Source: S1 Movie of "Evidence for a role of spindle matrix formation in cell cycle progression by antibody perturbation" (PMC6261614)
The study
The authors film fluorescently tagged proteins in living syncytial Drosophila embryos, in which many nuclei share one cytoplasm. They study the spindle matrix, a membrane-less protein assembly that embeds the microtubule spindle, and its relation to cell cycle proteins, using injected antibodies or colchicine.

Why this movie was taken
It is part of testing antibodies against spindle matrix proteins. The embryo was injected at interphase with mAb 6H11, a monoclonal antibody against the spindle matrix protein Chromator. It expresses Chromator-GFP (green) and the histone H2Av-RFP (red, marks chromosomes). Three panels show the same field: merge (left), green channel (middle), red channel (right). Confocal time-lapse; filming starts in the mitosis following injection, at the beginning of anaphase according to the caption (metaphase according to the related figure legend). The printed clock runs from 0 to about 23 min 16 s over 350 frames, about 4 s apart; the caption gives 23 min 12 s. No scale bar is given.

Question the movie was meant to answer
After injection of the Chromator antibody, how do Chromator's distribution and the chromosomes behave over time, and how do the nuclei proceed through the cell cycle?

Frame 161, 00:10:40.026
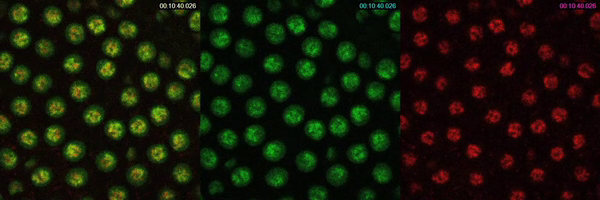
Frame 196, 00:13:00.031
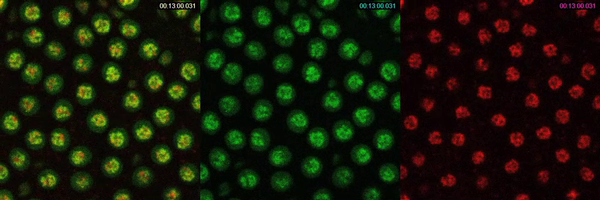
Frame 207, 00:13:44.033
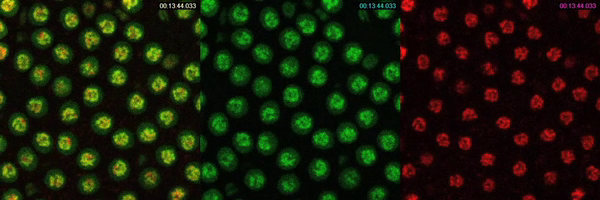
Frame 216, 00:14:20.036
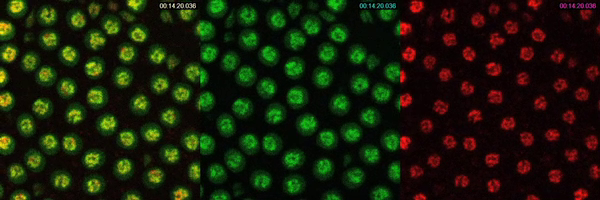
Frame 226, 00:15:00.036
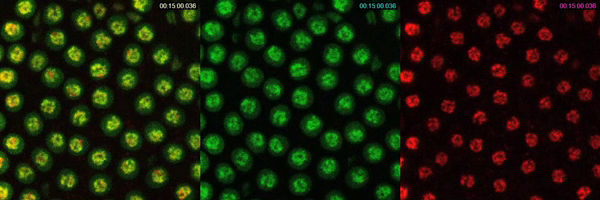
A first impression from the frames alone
Field-wide hold after chromosome condensation: Chromator stays on chromatin plus a bounded nuclear pool, with no spindle matrix. Seen: the same field completes one division and re-forms nuclei. Distinct H2Av threads appear by about 9-10 min and remain condensed for about 14 min, without alignment, decondensation or a spindle-shaped Chromator territory. Chromator forms two populations: bright on chromatin, and a dim pool with a round limit. A soluble pool is therefore present, yet no matrix forms. Inference: nuclei pass the condensation step but not envelope opening or matrix assembly, so the two parts of mitotic entry are separated. Antibody reaching nuclear Chromator only after the first mitosis, or with newly imported protein, would explain the one-cycle delay.

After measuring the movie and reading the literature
Chromator antibody holds nuclei before envelope opening
After an antibody to the nuclear protein Chromator is injected, fly-embryo nuclei finish one division, compact their chromosomes for the next and then go no further in the time filmed; this is the source paper's own main result, although the movie also shows dim Chromator filling the nucleus, which the paper's diagrams leave out.

First, what is missing. The movie has no envelope marker, the antibody was never imaged, and mitotic phosphorylation was not tested. The hold itself is real, and it is what the paper published this movie to show.

After the first division the nuclei re-form and condense their chromosomes. Chromatin area falls from 191 to 126 pixels by frame 157 and to 97 at the end. Between frames 185 and 350, 183 of 185 nucleus views are not elongated and 184 of 185 lack a plate; the same test finds 16 of 19 spindles elongated in frame 1. Chromator forms a bright chromatin population and a dim nuclear one in 181 of 181 testable views, with histone nearly absent from the dim region in 180, so lateral blur is not the cause. The hold is not frozen: nuclei swell, chromatin tightens and drifts off centre, and Chromator on chromatin dims late.

Other embryos supply the envelope evidence. Tubulin is excluded in 63 of 63 held S4 views and 71 of 74 central S2 views, the other three being intermediate. It enters in 85 of 86 views of dividing control-antibody nuclei in S3. At one time point in S2, 25 of 40 flank nuclei have admitted tubulin and 0 of 23 central ones have. S8 condenses without spindles; uninjected S5 divides. A hold before envelope opening is therefore well supported across three other antibody embryos, two of them tested with tubulin.

Cause and meaning are less certain. Antibody access during the first open mitosis fits the one-cycle delay, but is inferred. That nuclei have passed a genuine mitotic condensation step is untested: embryos lacking three cyclins show hypercondensed chromatin without phospho-H3 and are classed as interphase-arrested, and Polo stays out of nuclei here.

The source paper states the hold, the retained Chromator, the missing matrix, the delay and nuclear growth, and Fig 4 shows Megator still on the rim. The finding is not new.

What remains is a detail. The diagrams draw an empty nucleoplasm, while a third to a half of in-plane Chromator-GFP lies off chromatin in this embryo. This might mean that blocked release is not sufficient to explain the missing matrix. Surplus tagged protein explains it about as well, since chromatin fills the nucleus before condensation and no antibody-free movie of this line was available. Phospho-H3, labelled antibody, and an uninjected or control-IgG Chromator-GFP/H2Av embryo would decide.

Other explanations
1. G2-like arrest with non-mitotic hypercondensed chromatin (about 45%; also a closed-envelope hold, so not exclusive of the 85%). For: knockdown of cyclins A, B and B3 gives hypercondensed chromatin lacking phospho-H3; Polo stays out of nuclei in Fig 7E (43). Against: Cyclin B rises in nuclei in Fig 5F (37). Decisive test, phospho-H3, cannot be run here.
2. Envelope open but Chromator retained by binding (about 5%). Against: tubulin counts in S2 and S4 (40) and Megator on the rim in Fig 4B (41). Not tested in the main movie.
3. Injection or imaging damage (about 10%). Against: S3 cycles on (40, 42), hold is local in S2. For: one control IgG; some small, dim nuclei in the field; S2 flanks not clearly normal.
4. Merely a long interphase (about 3%). Against: S3's later closed phase, about 12 min, ends in opening (15); the paper reports no progress up to 45 min in 15 experiments (22). The movie alone ends in the hold.
5. Free pool is blur (about 5%). Against: H2Av nearly absent from the same pixels in 180 of 181 views (40).
6. Free pool is surplus tagged Chromator that was never chromatin-bound (about 45%). Not excluded: before condensation chromatin fills the nucleus, so release cannot be distinguished from excess (no testable pool at frame 60).

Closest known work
PMC6261614 (source, opened: 17, 18, 22, 23, 32): nearest; same movie, same hold, same account of the delay. Left as new: only the measured free Chromator pool.
PMC4331435 (opened, 33): triple cyclin A/B/B3 knockdown, hypercondensed chromatin at an interphase arrest, 3 of 3 embryos; cites McCleland for absent phospho-H3. Same: condensed chromatin without mitotic reorganization. Differs: cyclins removed, Chromator not imaged.
PMC7608951 (opened, 34): three-cyclin knockdown completes S phase then arrests in a G2-like state. Differs: no Chromator.
PMC4114980 (opened, 35): states that the matrix forms before NEB and that Chromator still leaves chromosomes under colchicine; no antibody hold in passages read.
PMC7265243 (abstract only, 27): NEB as the final barrier in human cells lacking cyclin B.
Not opened: Yao et al. (ref 5) and McCleland (ref 13), not returned by the searches.

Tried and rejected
Blur as the pool's source: rejected (30, 40). Repeated or spliced frames, drift jumps: none (2, 21). Common direction of off-centre chromatin: none (21).
Border nuclei in S2 as a dose-graded intermediate state: weakened. Only 1-6 round nuclei per frame have ratios of 0.8-1.4, and the local ring includes neighbours (40). Kept only as a lead.
Late decondensation in S2: Chromator texture CV rises to 0.21 at frame 450, then falls to 0.13-0.17; few nuclei and changing focus, so undecided (21, 25).
Against my reading or weak: 2 of 185 elongated nuclei and 1 of 185 plate-like chromatin in the hold; 3 of 74 S2 centre views with intermediate tubulin (40); chromatin Chromator falls from 116 to 89 between frames 217 and 350 (14), so 'stays on chromatin' holds but not at constant level. S8 cytoplasmic Cyclin B also rises 7 to 89, so gain or focus may contribute (15). S3 segmentation fails when crowded (frame 260, N = 1; 40). S2 frame 580 centre N = 2 (40). S4's held duration is uncertain: even frame spacing over the caption's 35:40 gives about 29 min, while Fig 4B's clock runs to 44:56 (41). A check excluded elongated nuclei; a check repeats the count without that filter.

